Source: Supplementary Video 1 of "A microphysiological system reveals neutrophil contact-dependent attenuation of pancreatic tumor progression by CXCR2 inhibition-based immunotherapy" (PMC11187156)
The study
The authors built a microfluidic chip in which human neutrophil-like cells (dHL-60, HL-60 cells differentiated with DMSO) and spheroids of the human pancreatic cancer line PANC-1 are kept either apart or together in a collagen gel. They use it to study how the two cell types affect each other and to test AZD-5069, an inhibitor of the neutrophil chemokine receptor CXCR2.

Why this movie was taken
It is the vehicle control (label "DMSO", no inhibitor) for the "contact" arrangement, with both cell types in the same gel. One spheroid is seen in grey brightfield; dHL-60 cells are yellow (CellTracker Orange CMRA dye). The yellow circle is a drawn region: the spheroid's starting long-axis diameter plus two dHL-60 cell diameters (13 µm each). A dHL-60 cell inside it is counted as in contact. Coloured lines and small rings are software overlays (TrackMate) following dHL-60 cells in the circle. Single panel, 10X objective, one image every 2.5 min for 12 h; clock in h:min. The white bar is probably 50 µm, as in the matching figure.

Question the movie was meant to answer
Without the inhibitor, how often do dHL-60 cells come into contact with the spheroid, and how long does each contact last?

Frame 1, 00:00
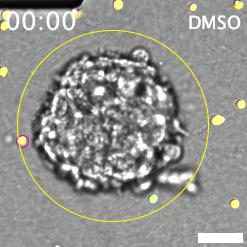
The system is a small tumour-immune encounter: a PANC-1 spheroid embedded in collagen among neutrophil-like dHL-60 cells. Neutrophils normally cross such a matrix by amoeboid migration, pushing an actin-rich front through the fibre pores while myosin contracts the rear, and they steer by chemoattractants. Pancreatic cancer cells are known from other work to secrete CXCR2 ligands such as CXCL8 and CXCL1, which probably form a gradient here too. With only vehicle present, CXCR2 signalling is left intact, so the movie sets the baseline for how often dHL-60 cells reach the tumour and how long they stay.

At the start, the tumour cells form a compact mass roughly 160 µm across, with rounded cells bulging from its edge. A few bright, elongated bodies extend into the gel at one corner, probably PANC-1 cells or debris already outside the main mass. About a dozen CMRA-labelled dHL-60 cells are scattered around it, mostly round, as expected of cells not yet strongly polarised; one just outside the circle is elongated, perhaps starting to move or two cells touching. Two lie within the circle and count as contacts, yet both show a gap from the main spheroid surface, so this criterion measures proximity, in projection, rather than proven adhesion. No recruitment is evident yet.

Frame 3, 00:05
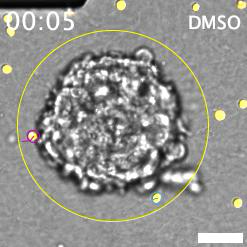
A dHL-60 cell has now closed the gap to the tumour. The cell that began at the edge of the circle advances about 10 µm relative to the spheroid, roughly 2 µm/min, and reaches its margin. It heads inward first, then turns obliquely along the edge, probably because the packed PANC-1 surface blocks its path; in projection, adhesion remains unproven. Amoeboid migration up a chemokine gradient would fit, but one approach cannot exclude random motility.

The other cell within the circle moves only with the spheroid and surrounding cells, so its short track reflects field drift; it counts as a contact without engaging the tumour.

Motility varies outside too: one cell at the upper left moves toward the spheroid, while another elongates and then rounds within 5 min, consistent with transient polarisation. The elongated cell beside the circle has rounded into a single body, so it was probably one cell, not two. The spheroid itself shows no clear change.

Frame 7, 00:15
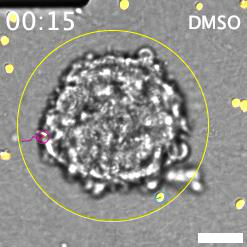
The tracked dHL-60 cell has stopped advancing at the tumour margin, so its proximity has become a sustained encounter. Allowing for field drift, it gains roughly 7 µm more over the first 5 min, then stays put. Its CMRA signal shrinks and fades as it meets the dark PANC-1 edge. The cell has probably slipped above, below or between surface cells and left the focal plane; dye loss or damage is less likely but not excluded. Entry is therefore unproven.

Other dHL-60 cells are motile without converging. The one just outside the circle beside the spheroid darts away to a neighbour, about 20 µm within 2.5 min, and remains next to it, perhaps through neutrophil-to-neutrophil signalling or by chance. One upper-left cell travels mostly tangentially, while a new one enters from the left, heading inward. These mixed directions argue against a strong, uniform pull toward the tumour yet. The second counted cell still only drifts, and the spheroid keeps its size.

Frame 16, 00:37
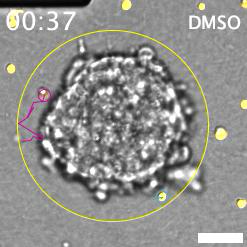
The single spheroid encounter is becoming a series of probing visits. The tracked signal leaves the tumour margin after 00:15 and is about 30 µm back at the circle's edge by 00:20. At 6 µm/min, one neutrophil-like cell could have withdrawn, but the software may have joined a lost cell to a new arrival. My "sustained encounter" was therefore premature, and contact duration is uncertain here. The cell then advances, retreats by 00:30 and returns to the upper-left margin, as expected if weak cues repeatedly reset its polarity.

A slender, almost dye-free body moves inward from above, about 24 µm between 00:35 and 00:37. That speed suggests a poorly labelled or out-of-focus dHL-60 cell, which the tracker has not marked.

On the right, a cell leaves its neighbour and moves about 18 µm nearer while circling sideways; two on the left depart. Recruitment thus remains mixed. The second counted cell stays put, while the PANC-1 rim bulges more at upper left without clear spheroid growth.

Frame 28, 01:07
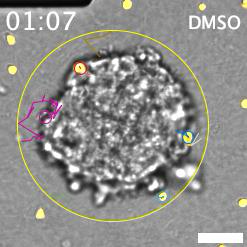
Contact has spread from one flank of the tumour to three: dHL-60 cells now sit against the PANC-1 rim on the left, upper left and right. The right-hand cell covers about 24 µm inward by 00:42, hesitates near the circle's edge, then reaches the margin by 00:57 and stays. Another polarises above the circle, trailing a thin tail, and heads for the upper-left rim between 00:47 and 00:57 at up to 7 µm/min. Its identity blurs there, because a faint CMRA signal, perhaps the dye-poor body seen earlier, already occupied that spot.

The left cell stays near the surface for 30 min, creeping along it as its signal fades, probably moving out of focus. A fourth makes a very short visit: it is about 15 µm inside the circle, beside a rounded rim cell at the lower left, at 01:00, back at the edge by 01:02, and about 22 µm beyond it by 01:07.

These arrivals fit intact chemokine guidance, but the departure shows it is not absolute, and chance encounters remain possible. The right-hand visit is split between two tracks, so counts may be inflated and durations shortened. The spheroid's outline is only about 5% larger in area than at the start, mostly through bulging rim cells.

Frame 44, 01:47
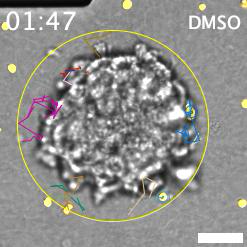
The lower tumour surface has become the busiest contact site, but most dHL-60 visits are short. A polarised cell outside the lower-left flank probably supplies the track that enters by 01:15; it skirts the tumour, then turns outward by 01:27 and is lost by 01:35. A second cell reaches the lower right rim between 01:27 and 01:35 before its signal disappears. A third sits at the lower-left rim at 01:40, but lies about 40 µm away at the circle's edge by 01:47, with another cell beside it. Such rapid reversals suggest weak adhesion or shifting cues.

The right-hand cell is the exception: it slides about 30 µm along the rim around 01:20–01:27, then holds for 20 min apart from one brief slip, perhaps at a more adhesive site.

The upper-left signal fades across several tracks until a clearly labelled cell reaches that rim between 01:30 and 01:32. Dye-poor bodies wander nearby uncounted; the left track's outward jump at 01:17 may be one of them. Several outer cells barely move, so motility varies. PANC-1 rim cells bulge more, and the spheroid's projected area is now roughly 8% above its start, a gradual spreading rather than proven growth.

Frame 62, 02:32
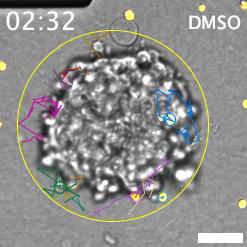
The most persistent dHL-60 visitor has left the tumour rim and is now searching within the spheroid's outline. The right-hand cell holds until about 01:55, so any strong adhesion was temporary. By 02:02 it has moved about 33 µm up and inward, then shuttles back and forth roughly 25 µm inside the edge, slowing after 02:25. Its CMRA signal stays bright, so it could be crawling over the surface; infiltration is unproven.

Another cell enters from below, pauses at the lower rim, runs inward by 02:25, then retreats about 55 µm in 7.5 min. The lower-left track alternates between bright and nearly dye-free bodies, so it may merge different cells.

From about 01:57, a transparent sheet on a narrow stalk spreads into the gel from the upper rim, then rounds into a thin-walled sphere about 30 µm wide by 02:22–02:32. The stalk favours a tethered PANC-1 membrane, probably a giant bleb from a swelling, damaged cell, although a spreading protrusion is possible; a vesicle that was free from the start is less likely. A labelled dHL-60 cell from above lies against the sphere's outer side by 02:22, but none is seen at its point of origin on the rim, so neutrophil killing is not shown.

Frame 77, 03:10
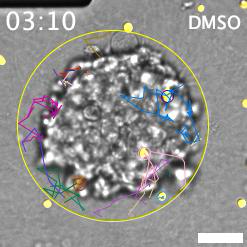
The contacting dHL-60 cells are now patrolling the tumour rather than settling on it, and even the most persistent one probably lets go. The right-hand cell runs about 37 µm toward the spheroid's middle by 02:40, lingers, turns back after 02:50 and reaches the upper-right rim at 03:02. By 03:05 a bright, polarised dHL-60 cell lies just outside the circle there, and none is seen on the right half, so it has almost certainly left. At 03:10 a labelled cell is back near the right flank under a new track. Returning that fast would need about 20 µm/min, more than its earlier steps, so it could be another cell; either way, the contact was interrupted.

A second enters at the lower right, covers some 40 µm inward between 02:45 and 02:50, is back at the rim by 02:52, and is inside again at 03:10. Speeds of 8 µm/min or more fit weakly adhesive amoeboid crawling, probably over the spheroid; squeezing through packed PANC-1 cells should be slower, but depth is unresolved.

A third skims the left flank and reaches the circle's edge by 03:10, so guidance still does not ensure capture. A stationary cell at the lower right keeps accruing contact time without engaging.

The transparent sphere and the dHL-60 cell touching it shift together about 12 µm tumourward, mostly by 02:45, suggesting mechanical coupling. A tethered bleb being drawn in or pushed could explain this.

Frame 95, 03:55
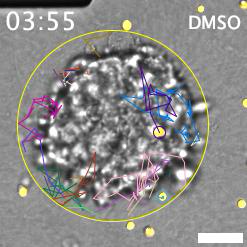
The tumour's lower surface is losing its visitors, while one dHL-60 cell keeps patrolling over it. The lower-right visitor covers about 45 µm along the spheroid by 03:17, reaches the rim, lingers there, and probably exits below by 03:55. A lower-left cell runs about 40 µm inward and is back at the rim by 03:25, then probably follows it out under a new track. Another grazes the left flank around 03:40 before leaving. With CXCR2 uninhibited, cells still detach readily, suggesting weak adhesion or cues too shallow to hold them.

The right-hand cell pauses until 03:17, then roams to the upper rim and back, ending with a 55 µm run after 03:47. That speed again favours surface crawling over infiltration.

The transparent sphere's outline fades by 03:55, through bleb collapse or defocus. A dye-poor body protrudes from the right rim, either a PANC-1 extension or an uncounted dHL-60 cell.

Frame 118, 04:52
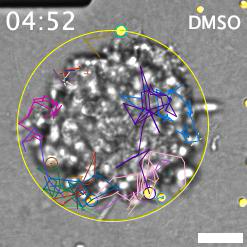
The tumour's lower surface is being recolonised, and a long contact is proving compatible with constant movement. The right-hand dHL-60 cell, counted without a break since 03:10 and perhaps the same cell that patrolled there before leaving at 03:05, roams its right half until 04:25, then zigzags to the lower rim by 04:52. A lower-left cell, probably the one waiting outside, enters by 04:05, runs about 48 µm inward, pauses until 04:25, then shuttles along the lower flank. Both remain bright, so weak adhesion with repeated repolarisation fits better than infiltration. The top cell becomes counted by 04:42 after little movement, while a faint body at lower left is tracked without clear CMRA signal.

The PANC-1 cells are changing too: the upper-right rim turns granular and bulges roughly 15 µm outward where the sphere was fading, perhaps through blebbing or loosening. The right-hand protrusion stays anchored and lengthens about 15 µm, favouring a PANC-1 extension over a dHL-60 cell. A thin process below, visible from 04:15, could be another extension or a tensed collagen bundle.

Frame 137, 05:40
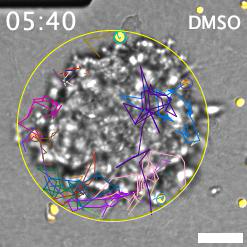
Contacts are turning over, with the tumour's lower surface losing its active visitors as the flanks gain them. The long-staying dHL-60 cell exits below by 05:00. The lower-left cell moves to the circle's lower edge and back toward the rim by 05:07, then is probably the polarised cell outside at 05:15. Its track instead continues on a body without clear CMRA signal, so contact time is probably overstated.

The faint lower-left body I doubted earlier brightens and creeps about 27 µm up the flank by 05:15, then lingers, so it is probably a dHL-60 cell coming into focus. Another touches the tip of the right-hand protrusion at 05:20, backs off by 05:25, and is probably the cell at the upper-right rim by 05:40. The top cell edges 7 µm inward, mostly after 05:25.

On the right, a PANC-1 cell appears to be letting go of the tumour: the protrusion's bright head stays out in the gel while its neck fades, and by 05:40 it looks like a separate spindle, although a thin, out-of-focus tether may remain. Its neck was already thinning before the dHL-60 cell touched it, so that touch need not be the cause.

Beside the top cell, a thin-walled, transparent lobe grows clearer beyond the PANC-1 rim, while the upper right becomes more ragged. Renewed blebbing would fit; neutrophil-inflicted damage remains unproven.

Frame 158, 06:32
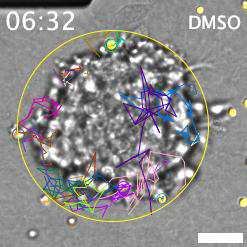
The active dHL-60 visitors on the flanks are letting go while the lower rim gains a steadier one, and a tumour cell has probably left the spheroid on the right. The upper-right visitor slips outward from 05:50 and is just beyond the circle by 06:05; probably the same cell swings around to the outer end of the separated right-hand body by 06:32. The left cell backs about 20 µm to the circle's edge by 05:50 and hovers there, so its contact may be counted intermittently. A lower-left entrant zigzags and probably leaves by 06:25, whereas another track holds at the lower rim from 05:57. The top cell creeps about 12 µm along the rim after 06:15. Brief, reversible engagement therefore persists with CXCR2 uninhibited.

Dye-poor bodies in the gel repeatedly elongate, round and move, so some are probably dHL-60 cells missed by the tracker.

The spindle on the right moves a few micrometres farther out with a tapered front, and from about 06:10 a dark gap of roughly 10 µm divides it from a second rounded rim body behind it. It can be followed back to a rounded body in the rim, so it is probably a PANC-1 cell invading alone, as PANC-1 cells do from spheroids in collagen in other work [PMC7281339]. Fine strands also fan from the right and upper-right rim, either cell extensions or collagen tensed by traction. The transparent lobe above becomes broader and fainter, fitting a swelling bleb or a thin spreading sheet.

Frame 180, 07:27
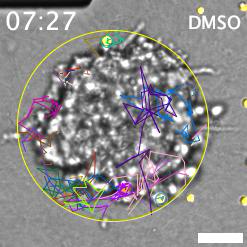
The PANC-1 spheroid is reshaping its surface while labelled dHL-60 cells leave its left side. The transparent lobe shrinks back toward the upper rim between 06:42 and 07:00, and by 07:10 a straight process begins emerging there, growing to roughly 30 µm. A spreading membrane sheet that retracts into a narrower protrusion now seems likelier than the damaged, swelling bleb I favoured, though a bleb can also retract and defocus is possible. Another thin process reaches outward from the left rim from about 07:10, probably a cell extension or tensed collagen.

On the right, the dHL-60 cell beside the separated PANC-1 body moves about 33 µm to the flank by 06:50, but is just outside the circle at 07:00. Probably the same cell skirts the edge, makes a brief lower-right excursion and is outside again at 07:27, so nearness still does not ensure retention. The separated body itself rounds up and makes no net outward progress, as if pausing.

The top cell shifts only slightly. The lower-rim cells hold position while their CMRA signal weakens, probably through defocus. A dye-poor body, perhaps an uncounted dHL-60 cell, reaches the lower edge.

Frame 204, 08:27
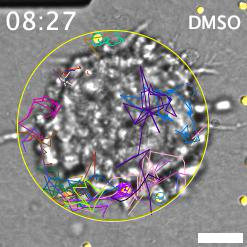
The PANC-1 spheroid is starting to extend into the gel, while most dHL-60 visits remain transient. The left process reaches farther and thickens, the right-hand strand lengthens, and the upper process gains roughly 8 µm. A new thin strand appears at the upper left around 08:07–08:17. Several formerly round rim bodies become elongated, and the separated PANC-1 body on the right stretches to about 20 µm by 08:00 and then advances about 8 µm outward, as a cell does when its front extends before its rear follows. Actin-driven protrusion with traction on collagen would fit; this also favours growing cell extensions over merely tensed fibres. No second cell is seen to break away. Small, thin-walled spheres at the right edge may be blebs or vesicles.

The dHL-60 cell waiting at the lower right enters by 07:37, skirts the lower rim by 07:57 and has probably left by 08:07. Meanwhile, the dye-poor body at the lower edge appears to gain CMRA signal around 07:57–08:07, supporting an out-of-focus dHL-60 cell, though a swap is possible. The top cell creeps only about 10 µm, and the lower-rim cells hold their positions.

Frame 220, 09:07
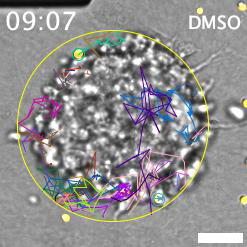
The PANC-1 spheroid is exploring the gel with protrusions that extend and retract in different places. The upper process disappears by about 08:47 and the left one shrinks to a stub by 09:07, so the outward growth I described earlier was not sustained there; withdrawal after weak collagen anchorage would fit, though defocus can contribute. The upper-right strand meanwhile swings outward, lengthening from roughly 27 to 45 µm, and a new process projects from the lower rim. The body that separated from the right rim moves about 17 µm farther out, near 0.4 µm/min, and its gap from the rim widens to roughly 30 µm. A PANC-1 cell migrating alone is therefore likely, at a small fraction of dHL-60 speed, although no marker identifies it.

The long-stationary top dHL-60 cell remobilises after 08:47, moving about 27 µm along the rim, fastest between 08:55 and 09:00, so its contact is reversible rather than fixed. At the lower left, a labelled visitor is inside at 08:55 and probably the one just outside by 09:00, repeating the brief-visit pattern. The lower-rim tracks stay put, but CMRA fades further, making their contacts less certain.

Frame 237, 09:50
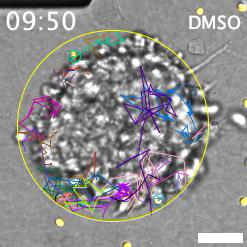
The PANC-1 spheroid keeps remodelling its protrusions while no new dHL-60 contact is evident. The upper-right strand straightens and reaches roughly 8 µm farther, as if under tension on collagen. The right-hand strand instead withdraws, mostly after 09:30, leaving a ruffled end near the rim; cycles of actin extension and failed or released anchorage would explain both. The ragged material at the upper-right rim gathers into a translucent body about 18 µm wide with a gap from the spheroid. A PANC-1 cell spreading outward is possible, but a shed vesicle or fragment is not excluded. Nearby, a rod-like rim body elongates outward, and the large detached body shifts about 8 µm around the flank.

The top dHL-60 cell slows to about 5 µm of net travel, and its CMRA signal shrinks abruptly between 09:22 and 09:30, probably as it leaves focus or slips beneath PANC-1 cells. The labelled lower-left cell changes shape yet stays outside, so motility alone does not produce contact. A dye-poor body reaches the circle's left edge.

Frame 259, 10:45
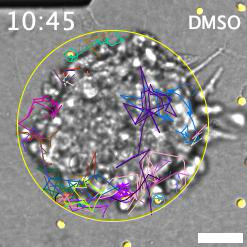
The PANC-1 spheroid's right flank is now its most active front, with several processes probing the gel together while dHL-60 contact stays static. A short process just beneath the upper-right strand grows to about 35 µm, clearly extended by 10:20, and a new, roughly 30 µm process emerges lower down, close to where the thin right-hand strand had withdrawn, mostly after 10:27. The upper-right strand holds, then shortens by about 10 µm late on. At the lower rim, a tapered process gives way to a rounded cell. Asynchronous actin-driven extension and release from collagen would explain this mixture.

The translucent body at the upper right lies nearer the rim by 10:17, after shifting about 20 µm, and is then no longer distinct. Passive shedding now seems less likely; a retracting PANC-1 protrusion or a dye-poor dHL-60 cell would fit better.

The top dHL-60 cell moves only about 4 µm, the lower-right cell stays put, and no labelled cell clearly enters. The tracks over the centre record earlier visits. Intact CXCR2 signalling is therefore not producing continuous recruitment, perhaps because nearby cells are less motile or cues have weakened.

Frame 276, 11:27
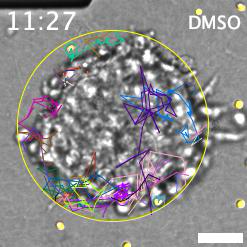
The PANC-1 front on the right flank keeps redistributing its protrusions: long strands are given up above as another grows below. The upper-right strand shortens steadily, from roughly 45 µm at 10:45 to under 30 µm by 11:07 and a short stub by 11:27. The process beneath it pulls its tip back about 10 µm, while the lowest one thickens and gains about 10 µm. Local loss of collagen anchorage beside continued actin-driven extension would fit; a focus shift, suggested by the coarser spheroid texture, may exaggerate the final loss but not the gradual shortening. A faint translucent body is again visible at the upper-right rim from about 11:00, so a retracting and re-extending ruffle or bleb is plausible.

The large detached body beside the flank rounds up, probably a PANC-1 cell pausing between protrusive phases.

The top dHL-60 cell backs about 8 µm away from the rim, mostly after 11:05, as its CMRA signal broadens. It may be re-emerging into focus, which argues against entry between PANC-1 cells. It still counts as in contact. The lower-right cell stays put and no labelled cell enters.

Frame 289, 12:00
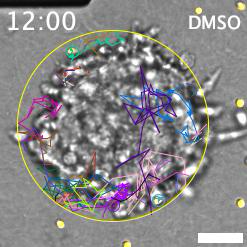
The encounter ends with a few quiet dHL-60 cells near a tumour that is still probing its gel. The top cell shifts about 4 µm back toward the rim and the lower-right one merely drifts. The lower-rim track steps roughly 10 µm sideways by 11:45 onto a spot without clear CMRA signal, so that third contact is doubtful. One labelled cell appears at the field's left edge at 11:32 and is gone by 11:37, while the other outer cells stay round and still. Late contacts therefore seem long mainly because these cells have stopped moving, probably not because chemokine holds them.

The PANC-1 rim keeps cycling. The uppermost right-hand strand does not return, but the process beneath it regains about 8 µm, the lowest one stays long and reaches toward the field's edge, the left process re-extends about 8 µm, and a bright rim body bulges out at lower right by 11:50. The translucent body swells to about 20 µm around 11:37, then shrinks by 11:55, strengthening the case for a bleb or ruffle. Over 12 h, with CXCR2 uninhibited, visits were frequent but mostly reversible, and neither infiltration nor killing was shown.

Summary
DHL-60 cells explore the PANC-1 surface by amoeboid migration, repeatedly polarising, advancing and withdrawing, while the tumour gradually reaches into the collagen. At 00:00 two cells count as contacts, neither visibly touching. Visitors reach the left, upper-left and right flanks by about 01:07, then the lower rim by 01:47. Most leave again. One probable single cell patrols near or over the tumour in two spells, about 00:55–03:02 and 03:10–04:55, with single steps of up to roughly 15 µm/min; it appears outside between them. Movement falls sharply after about 07:00, and by 12:00 the remaining cells are nearly still.

A rounded rim body extends from the right flank by 03:55, separates between about 05:10 and 06:10, and lies some 30 µm clear by 09:10: probably one PANC-1 cell invading alone. Several PANC-1 strands extend and retract, probably through actin-driven protrusion and changing collagen anchorage. The tumour's projected area rises gradually by about 25–30%. Loosening, flattening and outward movement are likelier main causes than proliferation. Chemokine guidance is plausible but unproven, and neither infiltration nor killing was shown.

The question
The authors' caption gives 43 contacts with a mean of 41.8 min for this spheroid. The movie agrees that contacts are frequent, especially in the first six hours, but that mean hides two behaviours. Most active visits last minutes to tens of minutes. The patroller stays about two hours per spell, the top cell over seven hours, the lower-rim track about six with fading CMRA, and the lower-right cell all twelve, although it starts apart and barely moves. Counted in full, the last three alone would supply about 25 of the roughly 30 contact hours implied.

Exact values are uncertain because tracks split, merge or continue without clear CMRA signal. The fixed circle measures projected proximity, and tumour protrusions cross it from about 04:07. With AZD-5069, the companion spheroid had 21 contacts averaging 13.5 min, the expected direction for CXCR2 dependence. However, it had a smaller circle, fewer labelled cells nearby and no near-stationary cell inside, so one pair of movies cannot establish the cause.

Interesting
1. PANC-1 protrusions and the departing cell concentrate on the right flank, where the patroller had been. Neutrophil-derived signals might promote invasion, but the inhibitor-treated spheroid also extends a right-hand process and enlarges by about 20%, which weakens a link to long contact. Local collagen structure or chance could explain it. Spheroids without dHL-60 cells, live actin imaging and mapping of contacts against later protrusions would test it.

2. The patroller crosses the tumour's outline quickly with bright CMRA signal, suggesting weakly adhesive surface crawling. I am moderately confident, since depth is unresolved. Confocal stacks with labelled PANC-1 membranes would separate crawling from infiltration, and integrin blockade would test adhesion.

3. Late contacts persist mainly because dHL-60 cells have slowed, while the tumour expands toward the stationary lower-right cell. Some labelled cells still move late in the inhibitor movie, so elapsed time alone may not explain this, though few cells are compared. Fading cues, declining health or receptor desensitisation remain possible. Viability dyes, fresh dHL-60 cells added late and reduced illumination would distinguish these, and a moving tumour boundary would show who makes contact.

